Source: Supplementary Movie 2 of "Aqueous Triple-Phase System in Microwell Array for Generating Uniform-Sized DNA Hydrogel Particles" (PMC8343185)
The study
A cell-free experiment with no living material. Three synthetic DNA strands (Y1, Y2, Y3) pair into a branched Y-shaped motif whose sticky ends can link into a gel. The DNA is loaded in dextran solution into a PDMS microwell array, then covered with PEG solution carrying magnesium ions and spermine, leaving a separate dextran droplet in each well. The authors study how DNA gel forms there.

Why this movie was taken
To look inside the droplets after the first annealing round (75°C for 1 min, then cooling), apparently in samples with the higher spermine concentration, 2.5 µM. Green is presumably Oligreen, a DNA stain that fluoresces with single-stranded DNA and more brightly with double-stranded DNA. The dextran dye is not shown. Spinning-disk confocal, single panel, several wells in view. Described as real-time; 30 frames, no clock, frame interval not stated. Scale bar 100 µm. Well diameter and DNA concentration are not stated for this movie.

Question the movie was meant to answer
Does the DNA material in each droplet move or change its arrangement after the first annealing round, and if so, how?

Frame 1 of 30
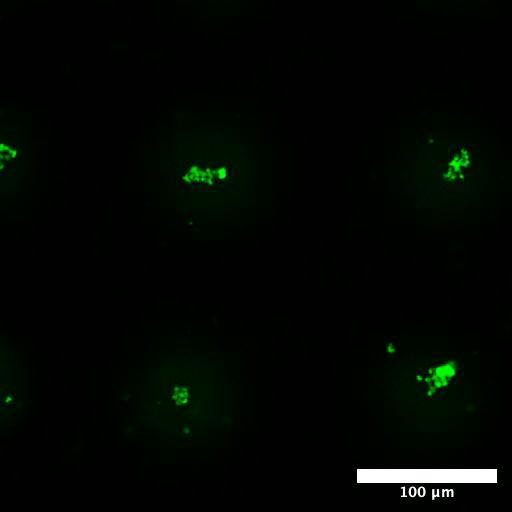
Three DNA strands pair into Y-shaped motifs, and their sticky ends join motif to motif into a network. Because no living material is present, base pairing, ionic attraction and diffusion do all the work. Dextran and PEG separate into two phases, leaving a dextran droplet in each well, and in other work DNA partitions into the dextran-rich phase. Magnesium and the polycation spermine, supplied from the PEG side, screen and bridge the phosphate backbones. Heating to 75°C should melt the sticky ends, and probably much of the Y motif, so that cooling lets them pair again. The movie asks whether the resulting material is still mobile or locked in place.

At the start the DNA has already condensed. Oligreen, presumably the stain, marks grape-like clusters of grains a few micrometres across, roughly one main cluster per well and about 10 to 35 µm long. A faint surrounding haze suggests that some DNA remains dissolved in the droplet, although out-of-focus light could add to it. The grains touch without rounding into one smooth body, as expected if they are gel-like or fuse slowly. Several wells also hold small separate grains, so collection is incomplete. One frame cannot show whether the grains move.

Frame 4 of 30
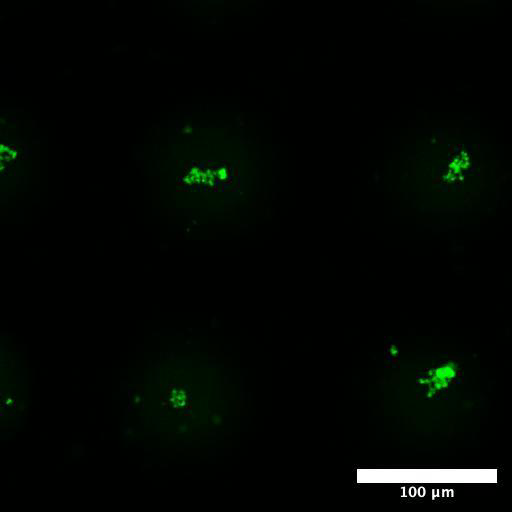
The DNA grains are still mobile inside the dextran, and one has already met a cluster. At the left of the lower right cluster, a grain that was separated by a dark gap closes it and now forms the tip of a short arm. The two keep separate peaks, so this looks like contact between stiff grains, through sticky-end pairing, spermine bridging or both, although overlap in depth is possible. The separate clump in that well creeps about 3 µm toward the cluster. In the lower middle well, two faint outlying grains on opposite sides each move roughly 7-8 µm toward the central cluster.

A shift of about 1 µm is shared by all wells, but movement from opposite sides cannot be whole-field drift, and its consistency is hard to explain by diffusion alone. Grains may be settling along a curved droplet interface, or circulating flow may be carrying them. Flow gains some support below the upper middle cluster, where one grain moves about 4 µm outward and fades while its neighbour moves inward. A grain appears above the same cluster, probably entering the focal plane. The large clusters keep nearly the same grain arrangement, so their contacts resist this motion.

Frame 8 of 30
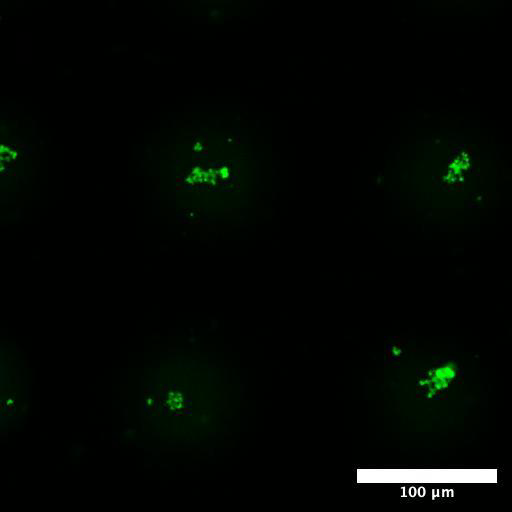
The DNA grains keep streaming toward the well centres, and steadily enough to point to directed transport more than random diffusion. In the upper middle well, the grain seen earlier comes into focus as a small multi-grain clump and advances about 14 µm toward the main cluster in nearly even steps, holding together as it moves. A grain below that cluster also moves inward, by about 6 µm, and others come into focus around both upper wells.

In the lower middle well, grains on opposite sides each travel about 9 µm inward while the cluster shifts about 3 µm as a unit; the left grain sharpens and the right one fades. Because inward-moving grains both enter and leave focus, simple settling down one bowl-shaped interface looks less likely. Circulating flow in the droplet, perhaps left by heating or interfacial stress, is a better guess.

The large clusters still resist rearrangement, and the grain that met the lower right cluster stays in place as the tip of its arm, as expected if grains bond on contact. No further grain has clearly joined a cluster in this interval.

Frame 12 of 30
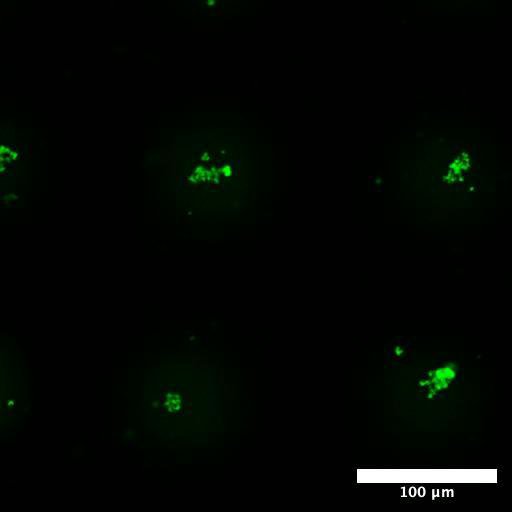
Transport is still gathering the DNA grains inward, and the gap to the main cluster is closing in some wells. In the upper middle well, the multi-grain clump advances about 9 µm and a single grain beside it about 10 µm, while the main cluster shifts roughly 2 µm with its grain arrangement largely intact. In the upper right well, an outlying grain sharpens and moves about 9 µm toward a nearly stationary cluster. A blurred clump also comes into focus in the upper left well while moving toward that cluster.

The motion is uneven: the lower right clump creeps only about 2 µm, and the grain below the upper middle cluster barely approaches it. At the left of the upper right well, a grain brightens with little lateral movement, suggesting a mainly vertical path. In the lower middle well, the left grain fades as it nears the cluster and the right one disappears, so these probably leave the focal plane rather than join. Flow circulating through depth remains a good guess. Approach alone does not ensure bonding, and no new contact is clear in this interval.

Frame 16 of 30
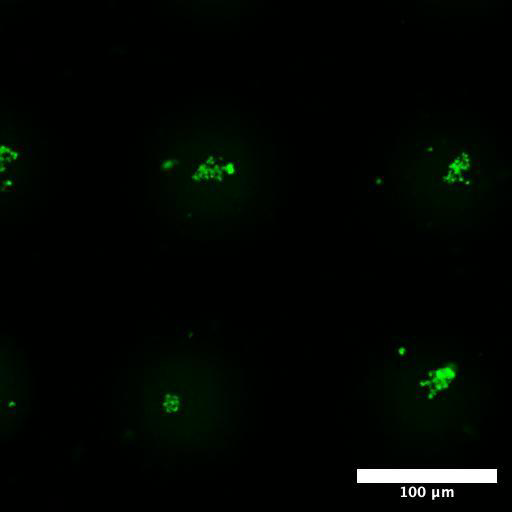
The droplets now bring separate DNA pieces up to the clusters, and two appear to make contact. In the upper middle well, the multi-grain clump closes its gap and abuts the top of the main cluster, while both keep their outlines. In the upper right well, a single grain moves about 5 µm to the cluster's lower edge. Contact without rounding suggests sticking between stiff grains, perhaps by sticky-end pairing or spermine bridging, though overlap without bonding is not excluded.

Delivery continues from other sides: a blurred clump sharpens left of the upper middle cluster while travelling roughly 12 µm inward, and grains in the upper right and upper left wells each advance about 10 µm. Inward travel is not universal. The grain below the upper middle cluster has stalled or retreated slightly, and one above the lower middle cluster edges outward by about 3 µm. Speeds and directions that differ between grains fit circulating flow, probably sampled at different depths, better than a simple pull toward the cluster.

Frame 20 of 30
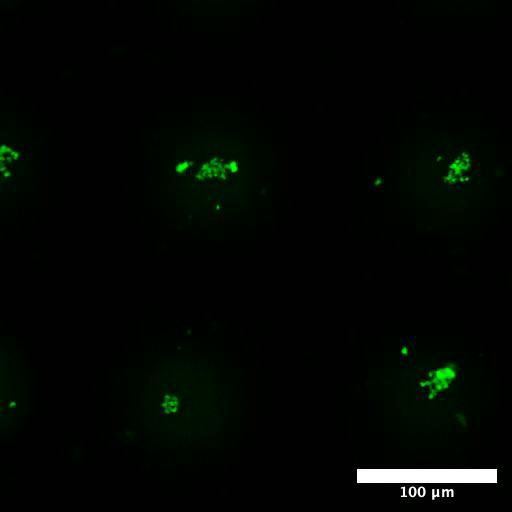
The droplets keep delivering DNA to the clusters, and earlier contacts are holding. In the upper right well, the grain that reached the lower edge slides against the cluster's corner and stays, which favours sticking. In the upper middle well, the clump on the left moves about 10 µm inward, narrowing its gap from roughly 15 to 5-7 µm, while the main cluster shifts about 2 µm ahead of it in the same general direction. The cluster's upper protrusion now sits closer to the rest, so weakly attached pieces probably still pivot or pack under flow, though a tilt in depth could look similar. In the upper left well, the separate grain travels about 6 µm and reaches the cluster's lower end; it dims, so it may lie at a different depth rather than be bound.

A blurred clump enters focus below the lower right cluster and moves about 9 µm toward it. Below the upper middle cluster, a new grain rises about 11 µm inward, while the stalled grain nearby fades. Such contrasts between neighbours again favour depth-dependent circulation over a uniform attraction. Clusters remain granular, consistent with bonded gel grains that aggregate faster than they fuse.

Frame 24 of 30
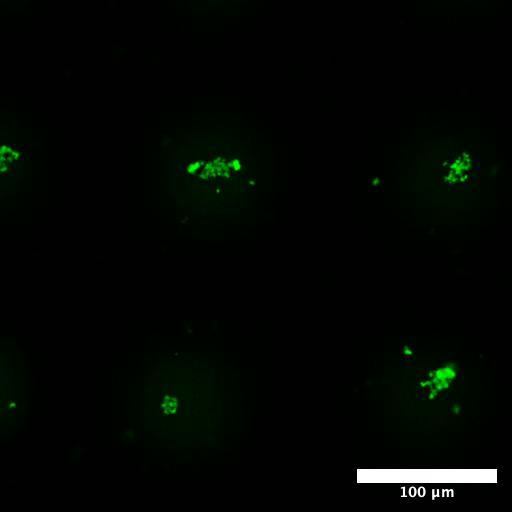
The droplets go on carrying DNA to their clusters, and the largest incoming piece now docks. In the upper middle well, the left clump advances about 8 µm in nearly even steps and meets the main cluster at its upper corner, with a dark slit still between them lower down. The cluster has been creeping in the same general direction since well before contact, about 2 µm in this interval, so the faster clump is catching up with it. Two stiff, irregular gel pieces probably touch first at projecting grains, where sticky ends or spermine could link them; matched motion afterwards would test that.

Two single grains in this well also move inward by 10-12 µm from below and from the right; the lower one slows as it nears the cluster. In the upper right well, a second grain reaches the cluster edge, while the distant outlier barely moves. In the lower right well, the blurred clump sharpens and rises another 7 µm toward the cluster. The grain at the upper left cluster's lower end slides onto the end grain and is no longer resolved from it, so it has either stuck there or lies at another depth. Clusters stay granular, so collection still outpaces fusion.

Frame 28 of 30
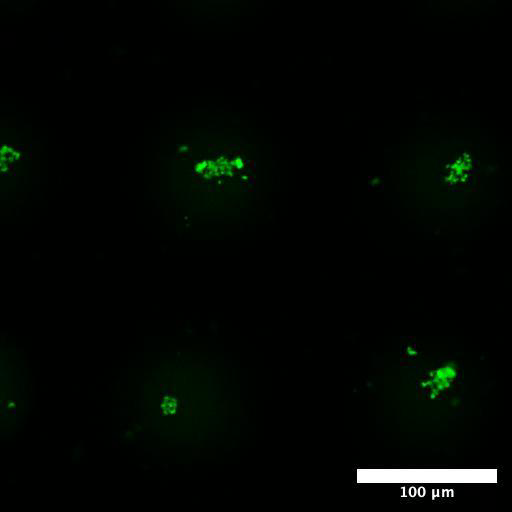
The dextran droplets are still compacting their DNA, and the piece that docked in the upper middle well now packs against its cluster. The clump moves about 6 µm further while the cluster shifts about 2 µm the same way, so the slit between them narrows. The cluster keeps the direction and pace it had before contact, so there is no sign that the clump is driving it; the same flow probably carries both. Because the clump still moves faster, it is probably pivoting or sliding into place, and bonding remains unproven. Its outline and the grains persist, so the pieces have not fused.

In the same well, grains below and to the right each move about 6 µm inward, slower than before, and another clump comes into focus and travels about 8 µm inward. In the upper right well, the second grain now lies against its cluster. The blurred clump in the lower right well comes another 6 µm closer but dims as it nears the cluster, so it is probably leaving the focal plane rather than joining. The distant outlier by the upper right cluster dims with little lateral movement, again suggesting a mainly vertical path. The lower middle cluster barely changes, as expected if circulation differs between droplets and depths.

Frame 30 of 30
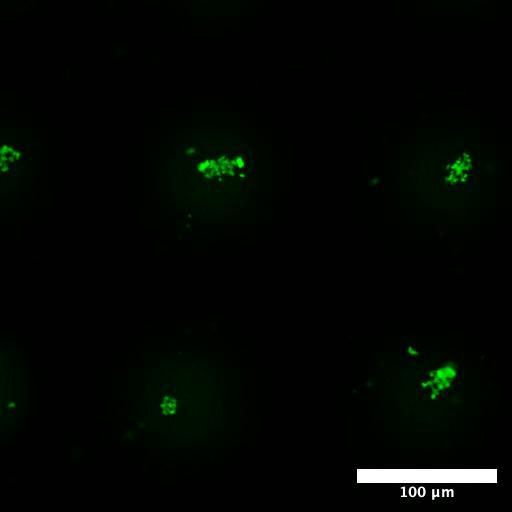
The dextran droplets keep gathering DNA to the end, and the upper middle cluster is still compacting. Its docked clump advances about 2 µm while the rest of the cluster shifts about 1 µm the same way, so their motions are converging and the slit between them is harder to see. Being pressed or stuck together would both explain this, so bonding is likely but unproven. Grains below and to the right creep about 2 µm closer without clearly joining, while the blurred clump outside travels about 5 µm inward. The other clusters barely change.

Across the movie, the DNA is mobile as separate pieces, but grains within clusters largely keep their arrangement. Circulation probably carries pieces inward and lets stiff gel grains stick on contact, perhaps through sticky ends or spermine. The clusters never round into one smooth body here, so this first annealing round leaves collection incomplete. Further heating might loosen the contacts and allow fusion, which this movie does not test.

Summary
Three DNA strands form Y motifs whose sticky ends can link into a gel, with magnesium and spermine screening and bridging the phosphates. By frame 1 the DNA has condensed into granular clusters, roughly one main cluster per well, with separate grains around some. By frame 4 a nearby grain meets the lower right cluster and stays as the tip of an arm to the end. From frames 4 to 12, separate grains and clumps travel mostly toward the clusters, entering and leaving focus. By frame 16 a multi-grain clump abuts the upper middle cluster and a grain reaches the upper right one, where it stays. A second clump sharpens left of the upper middle cluster, docks by frame 24 and packs closer by frame 30. In the lower right well, one clump creeps about 15 µm inward without arriving, and another travels about 25 µm from frame 15 before fading near the cluster. Whole clusters also shift, by roughly 15 µm in the upper middle well and 11 µm in the lower middle one, while the upper right and lower right ones barely move. The lower middle cluster ends farther from its droplet's centre than it began. Directed circulation through depth probably carries the DNA, and stiff grains stick on contact without rounding. Absolute times and speeds are unavailable because the frame interval is not stated.

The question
The movie answers this partly. The DNA clearly moves after the first annealing round: grains and clumps travel inward from different sides throughout the movie, and clusters shift as units. The arrangement changes mainly by adding and packing pieces, seen in the lower right well by frame 4, the upper right well from frame 16, and the upper middle well at frames 16, 24 and 30. Grains already within the large clusters largely keep their positions, and no cluster rounds into one smooth body. Movement is not uniform: some grains stall, move outward or leave focus. The upper middle cluster creeps at a steady pace before and after its second clump docks, so flow, rather than pushing, probably moves it. In the companion movie of the same system, a clump crosses one droplet sideways by about 40 µm, which also fits flow better than settling to the centre. A single focal plane cannot prove bonding or establish what drives the flow. There is also no comparison before annealing or after further rounds.

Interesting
1. Transport differs between wells and even between neighbouring grains. This could reflect circulation driven by residual heat or interfacial stress, sampled at different depths. I am fairly confident of flow but unsure of its cause. Inert tracer beads and fast z-stacks, with temperature held constant, would test it.

2. Grains touch through the whole movie yet stay distinct at a few micrometres across. In other work, Y-motif condensates are liquid and fuse near their transition temperature but become gels on further cooling (PMC10044877). Here gelation may likewise arrest fusion, with sticky ends or spermine holding the contacts. I am fairly confident that fusion is slow on this timescale, but less so of the cause. FRAP across contacts, non-complementary sticky ends and a spermine series would separate these effects.

3. The lower right cluster, and one end of the upper middle one, contain a brighter, smoother mass beside grainy parts. This could be partly fused or denser gel, though stacked grains could look the same and the detector is saturated in part of both. My confidence is low. High-resolution z-stacks at lower exposure, plus a label attached to one strand, would test it.

